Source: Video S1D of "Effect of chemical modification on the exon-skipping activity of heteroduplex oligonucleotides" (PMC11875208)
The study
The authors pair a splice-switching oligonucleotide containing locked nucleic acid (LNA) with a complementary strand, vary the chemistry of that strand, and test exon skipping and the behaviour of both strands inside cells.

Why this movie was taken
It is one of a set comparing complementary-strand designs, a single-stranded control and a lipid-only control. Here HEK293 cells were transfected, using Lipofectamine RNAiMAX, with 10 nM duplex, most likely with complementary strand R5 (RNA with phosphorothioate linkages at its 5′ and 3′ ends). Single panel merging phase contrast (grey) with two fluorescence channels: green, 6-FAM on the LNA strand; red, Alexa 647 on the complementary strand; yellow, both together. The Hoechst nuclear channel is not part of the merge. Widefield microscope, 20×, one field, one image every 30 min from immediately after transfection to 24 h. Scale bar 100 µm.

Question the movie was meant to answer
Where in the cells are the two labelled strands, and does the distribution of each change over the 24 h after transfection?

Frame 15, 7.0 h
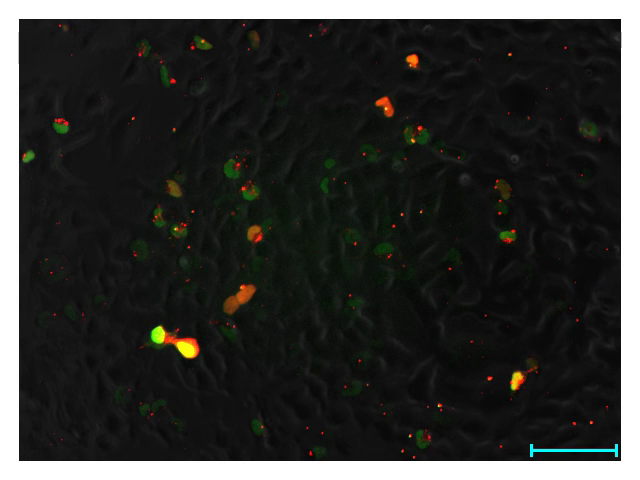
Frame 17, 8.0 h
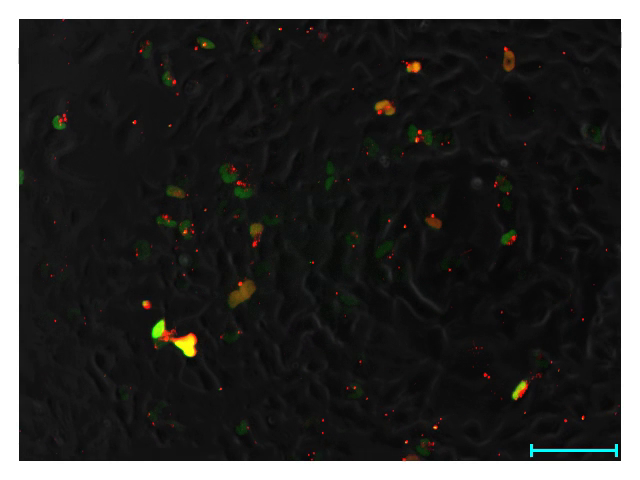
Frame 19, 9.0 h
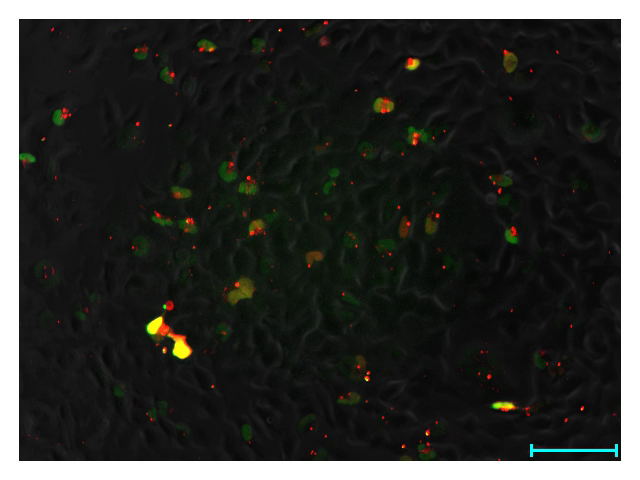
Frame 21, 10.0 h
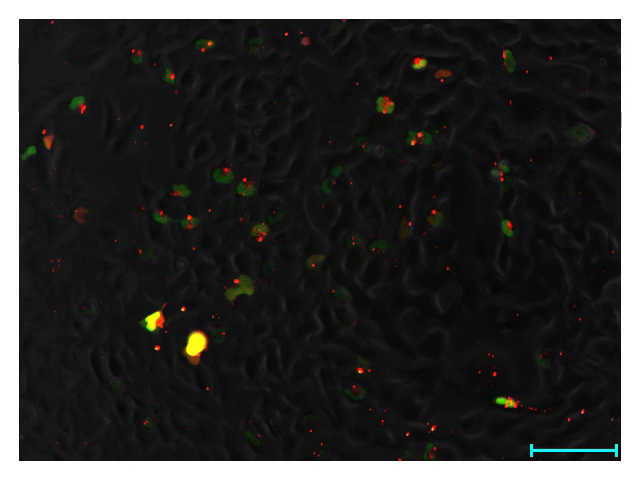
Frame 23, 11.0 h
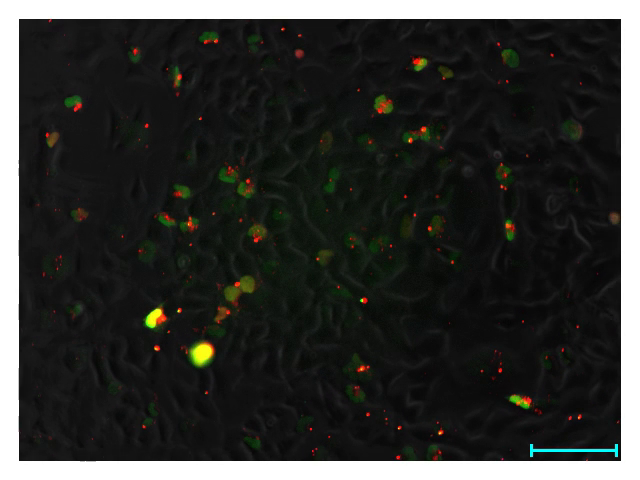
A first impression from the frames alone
Visible 6-FAM in a spot may mark complexes able to release, while Alexa 647-only puncta stay silent. Several cells fill where a compact spot carrying both labels had sat, sometimes for hours. Clusters dominated by Alexa 647 beside 6-FAM-positive nuclei usually persist without a new fill. Fluorescein dims strongly in acid and Alexa 647 does not. A spot that stays bright in 6-FAM may therefore lie at the cell surface, in a non-acidified endosome or in a damaged one, while Alexa 647-only puncta would be intact acidic compartments. On this reading the long wait is mostly time before acidification, not slow rupture of a lysosome. The notes treat both kinds of punctum simply as waiting or stored cargo. Saturation and a bias toward tracing only spots that later filled are real concerns.

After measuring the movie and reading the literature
Two-colour spots more often precede cell filling
In one movie, the spots seen just before a cell filled with oligonucleotide (16 of 21) were usually greener than most spots that did not fill, but nearly all green-and-red spots did not fill, four other movies agree only weakly, and the proposed cause, acidity, is untested.

The decisive tests of the acidity idea cannot be run here: there is no pH or membrane marker, pH-insensitive dye on the LNA strand or raw channel. The measurements address only whether spot colour predicts filling.

When lipid-delivered oligonucleotide escapes, a cell lights up between two 30-min frames. The first reader saw two-colour spots beforehand and silent red ones elsewhere. I found spots by red alone and fills by spreading red alone. In this movie 16 of 21 compact precursors were greener than the upper quartile of non-filling spots (medians 0.36 and 0.09). Matched for brightness and time they ranked 0.83, chance being 0.5; matching also for age and texture gave 0.82.

That effect is narrower than it sounds. The compactness filter was added afterwards; without it the rank is 0.63, and only 15 of 662 of the greenest punctum-frames were followed by a fill, against 6 of 1,336 of the reddest. Four other dual-label movies lean the same way with the filter (0.59-0.66), but one reverses under position matching, and unfiltered, the greenest class was not the most releasing in mmc2, mmc3 (0 of 915) or mmc4. Double label is not sufficient (25 of 95 long isolated tracks never filled) or necessary (4 of 21 precursors were nearly red-only). Red puncta beside green nuclei could not be colour-scored, and new fill was not rarer there.

For acidity, evidence is indirect. Only 2 of 24 double-labelled tracks turned red and ratio did not fall with age, but most such tracks were stationary and may lie outside cells, so this is weak. On one visually cell-free patch of mmc6, green fell from 0.161 to 0.018 relative to red: a spot can look red-only without an endosome. Filled cells were greener than their precursors in only 8 of 21. Conversely, near-red precursors giving cells with visible 6-FAM fit hidden or quenched dye. Acidity is therefore unsupported, not refuted. Waiting was mostly short (17 of 21 at most one earlier frame), though tracking breaks understate it and one spot waited hours.

I infer that visible green mainly marks a well-loaded, in-focus complex on a cell, and red-only spots are mixed. Precursor and fill ratios agree on average but not event by event (rho 0.21). Changing 1-3 px misregistration and defocus remain serious.

The paper reports red granules but, in the passages read, no relation to filling. PMC7933600 already shows two-strand release at the RAB5A stage and complementary strand in lysosomes. What is left is a modest one-movie association.

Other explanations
A. pH reading (6-FAM-visible = non-acidified, red-only = intact acidic compartment; wait = time before acidification): about 15%. For: 6-FAM dims in acid (established knowledge); ratio predicts fills in the main movie; near-red precursors whose cells then show 6-FAM. Against: only 2 of 24 double-labelled tracks became red-only, no decline with age. That test is weak: 71 of 95 such tracks were stationary and many may lie outside cells, where acidification is not expected. On one visually cell-free patch of mmc6 the ratio fell 0.161 to 0.018 while median red was 1,000-1,550, so red-only appearance needs no acid endosome. Filled cells, at cytosolic/nuclear pH, were not greener than precursors (8/21 higher). Not refuted.
B. Optics/display only (offset drift, focus, bleaching, clipping, chroma compression): about 20%. For: changing 1-3 px offset, ring defocus, green loss in mmc4 and mmc6, non-monotonic fill rates in other movies. Against: time-, flux- and position-matched effect in the main movie.
C. Freshness (newly landed complexes are double-labelled and fill soon): about 15%. For: main-movie fill counts fall with observed age: 11 fills against 359 non-filling frames, then 6/155, 2/273, 2/194. Against: age matching keeps the effect; non-filling ratio falls only 0.11 to 0.05.
D. For red clusters beside old nuclei: complementary strand in lysosomes after release, as published for a related duplex. Not tested here.

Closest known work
Nearest: PMC7933600 (opened). LNA heteroduplex with RNAiMAX, frames every 30 s: single vesicles suddenly separate and release both strands, with transient RAB5A and later RAB7A; at 24 h complementary strand is enriched in lysosomes and antisense in nuclei, with AF488/AF647 swapped. Same: discrete two-strand release, at an early-endosome stage, and complementary strand in lysosomes. Differs: 6-FAM, 30-min sampling to 24 h. What is left as new is only the modest link between visible 6-FAM ratio and an imminent fill.
PMC4482072 (opened): dual-label siRNA, early burst then slow release; ratio reads integrity by FRET, not which spot will release.
PMC9968291 (opened): automated AF647-siRNA release detection with lipoplexes; one dye, no colour predictor in the passages read.
PMC12217163 (abstract only): galectin-marked damage permits release.

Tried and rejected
Whole-image colour counts: dominated by filled cells. First fill detector: flooded by moving filled cells. Unfiltered fill list: included some cells already filled, but its weaker result is reported. Colour beside green nuclei: contaminated by nuclear green and offset. Dye-swap figure as a punctum test: too low resolution. A check stopped with an error from mmc3 onward (rerun); a check stopped at the last mmc6 item. Five searches found no paper using colour ratio to predict release; absence from these searches is weak evidence.

